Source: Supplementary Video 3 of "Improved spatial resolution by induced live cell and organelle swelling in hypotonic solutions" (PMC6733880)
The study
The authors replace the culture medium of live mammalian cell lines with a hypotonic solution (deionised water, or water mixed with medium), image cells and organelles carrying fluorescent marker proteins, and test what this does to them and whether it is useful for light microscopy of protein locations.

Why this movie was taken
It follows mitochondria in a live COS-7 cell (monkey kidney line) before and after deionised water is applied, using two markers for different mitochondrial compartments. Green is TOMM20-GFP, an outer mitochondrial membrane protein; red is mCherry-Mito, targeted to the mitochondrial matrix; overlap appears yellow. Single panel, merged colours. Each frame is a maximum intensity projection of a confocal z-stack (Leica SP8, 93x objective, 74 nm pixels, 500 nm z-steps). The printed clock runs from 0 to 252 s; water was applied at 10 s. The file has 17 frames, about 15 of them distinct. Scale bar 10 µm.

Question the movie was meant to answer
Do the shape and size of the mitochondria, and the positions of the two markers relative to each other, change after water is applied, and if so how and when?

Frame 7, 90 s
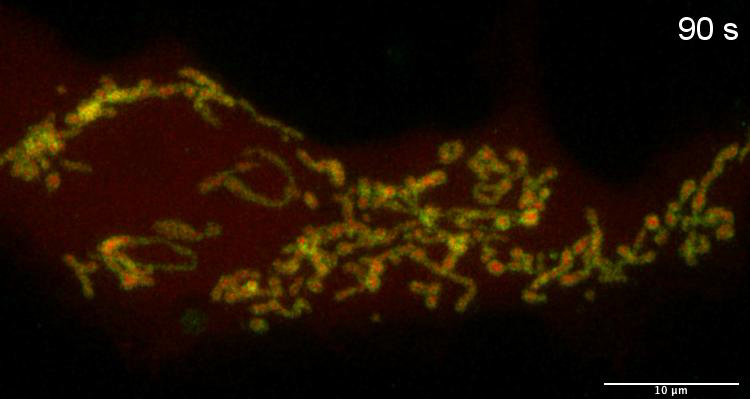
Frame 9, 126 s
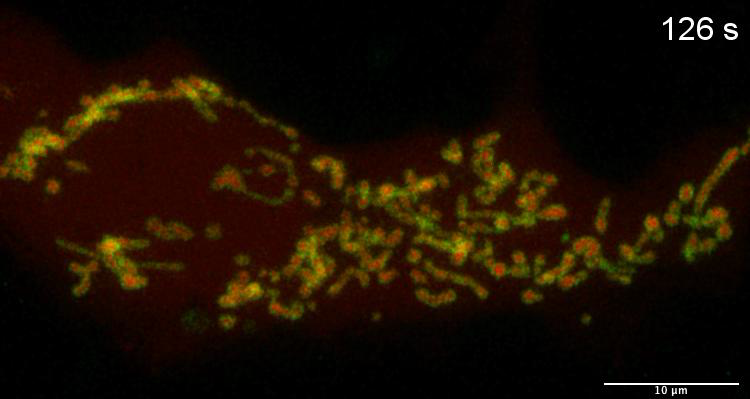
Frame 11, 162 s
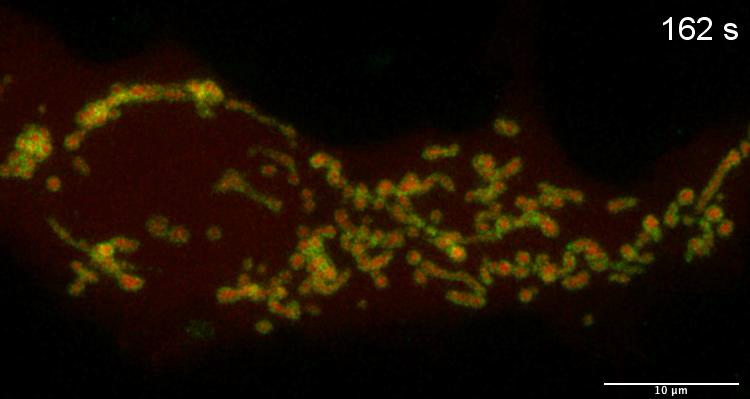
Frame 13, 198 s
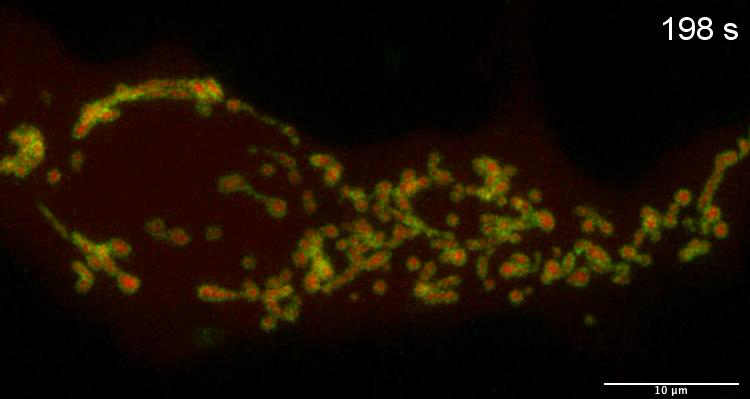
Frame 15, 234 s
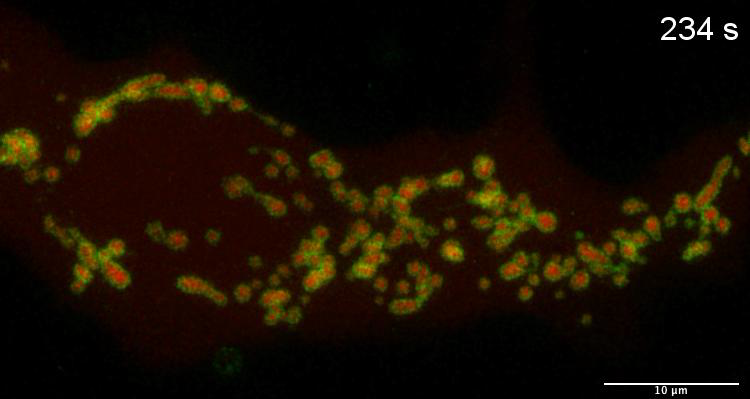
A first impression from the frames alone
TOMM20-rich, matrix-poor threads between matrix-bright beads. Seen in frames: from about 90 s, some stretches between beads look dominated by TOMM20 while matrix marker concentrates in the beads. At 252 s a faint TOMM20 line with no detectable matrix marker crosses the gap. Inference: matrix may be squeezed out of necks while an outer-membrane tube persists, so pieces that look separate could still be joined. This would make the count of fragments an overestimate and could explain how tubules re-form when medium is restored. Caution: thin necks hold little matrix volume relative to membrane area, so the ratio shifts geometrically even without exclusion, and a few TOMM20-rich spots already exist at 0 s.

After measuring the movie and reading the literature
Some swollen mitochondrial beads stay joined by threads
In cells flooded with water, at least one pair of swollen mitochondrial beads that looked separate by its inner contents stayed joined by a thin outer-membrane thread with no detectable contents, so counting beads by an inner marker could overcount mitochondria.

Continuity of the links could not be tested: no bleaching, electron microscopy or inner-membrane marker exists for them. What follows is marker distribution.

Water turns the thread-like mitochondria of this COS-7 cell into beads. The reader saw TOMM20-rich, matrix-poor links from 90 s and a thread at 252 s. The thread is real signal, over ten null standard deviations above random lines, but it appears only in the last two time points, carries weak red signal, and was not seen to reach a bead at both ends. The wider change is modest: stretches poor in matrix rise from 28% to 33-39%, and most of the spread comes from matrix-rich beads. So the main movie verifies no joined pair.

Video 10 has separate channels. I examined three strands, chosen by eye. In one N2a tubule, two spheres stay joined by a TOMM20 strand from about 75 to 240 s; TOMM20 per length falls to 43-45% while matrix falls from 264 to undetectable. After medium returns the region is tubular again by eye. In one RPE-1 tubule matrix falls by 37% while TOMM20 is unchanged, but once the link thins its matrix is close to that expected from geometry. The third strand, in the same N2a cell, keeps matrix. So matrix is undetectable in 1 of 3 strands. Cell-wide loss of matrix along TOMM20 is robust to threshold in 1 of 4 cells, RPE-1.

I conclude that some beads separated by the matrix marker are probably still linked by outer membrane. Squeezing out beyond geometry is possible but unproven: it rests on one strand and two early frames of another, with correlated errors and an assumed constant TOMM20 density. That links guide recovery is inference.

The paper states that swelling causes no fragmentation, and counts matrix-marked beads as mitochondria, 66 before and 243 after. If one mitochondrion can hold several matrix beads, the count may be too high. My object ratios depend on threshold and cannot size this. I did not open Fig. 5, which pairs TOMM20 with an inner-membrane marker, nor Figs 3 and 6.

The kind of event is known: matrix beading inside an unconstricted Tom20 tube, and matrix-free outer-membrane tubules drawn by force. What remains as new is a hypotonic example with both markers and its bearing on counting. The deciding test is photobleaching one bead of a linked pair in each channel, with an inner-membrane marker or correlative electron microscopy.

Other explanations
1. Plain geometry of a narrowing tube: fits cell-wide slopes, RPE-1 frames 6-8 and the pre-existing matrix-poor stretches; does not fit the N2a left strand or RPE-1 frames 4-5. About 0.5 as the whole account of the ratio shift. 2. Overlap in projection: likely in the crowded COS-7 region named by the reader and in TOMM20 object counts; unlikely for the isolated N2a strand. About 0.15. 3. TOMM20-GFP on another membrane or a pulled tubule: plausible for the COS-7 thread seen only in frames 15-16. About 0.3 for that thread. 4. Weak matrix hidden by cytosolic mCherry or bleaching: bead matrix stays bright, but the background error in the N2a strand (about 20 units) is not far below the 30-40 units predicted, so a residue cannot be excluded. About 0.2. 5. True scission with membranes touching: not excluded below resolution; persistence from 75 to 240 s argues against. About 0.2. 6. Noise or compression as the cause of the thread: rejected. Rivals overlap, so these do not sum to one.

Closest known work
Nearest, PMC5472732 (opened, passages): spontaneous inner-compartment constriction in neurons and 293T cells, matrix in reversible beads while Tom20-GFP neither constricts nor bulges. Same: both markers, matrix beads within continuous outer membrane, osmotic bulging proposed. Differs: spontaneous, no water shock, no thin threads between full spheres in the passages read. PMC10998583 (opened, passages): pulled outer-membrane tubules without matrix, 18.95% of spontaneous COS-7 tubulation; differs in force. PMC13627768 (opened, passages): review of pearling with continuous contour, names osmotic perturbation. PMC4713473 and PMC11853634 (not opened; search openings only): plant outer-membrane protrusions; pearl-necklace mitochondria. Left as new: one hypotonic example of a persistent matrix-undetectable TOMM20 link, and its bearing on matrix-marker counts. Four searches found no such paper.

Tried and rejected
Against the reading: the N2a right strand keeps matrix in most samples; RPE-1 frames 6-8 agree with plain geometry; the main thread has weak red signal; matrix-poor stretches are 28% before water; COS-7 and U-2 OS show little cell-wide change; one Video 11 link keeps faint matrix. Object counts: matrix per TOMM20 object in RPE-1 rises 1.2 to 4.2 at the low threshold but goes from 2.3 to 1.7-2.8 at the high one, and in RPE-1 and one N2a threshold it is as high or higher after recovery, so it cannot measure overcounting. Whole-cell slopes are noise biased, N2a is about 2 already at 0 s. N2a frames repeat in pairs (17=18), so I count one of each pair.

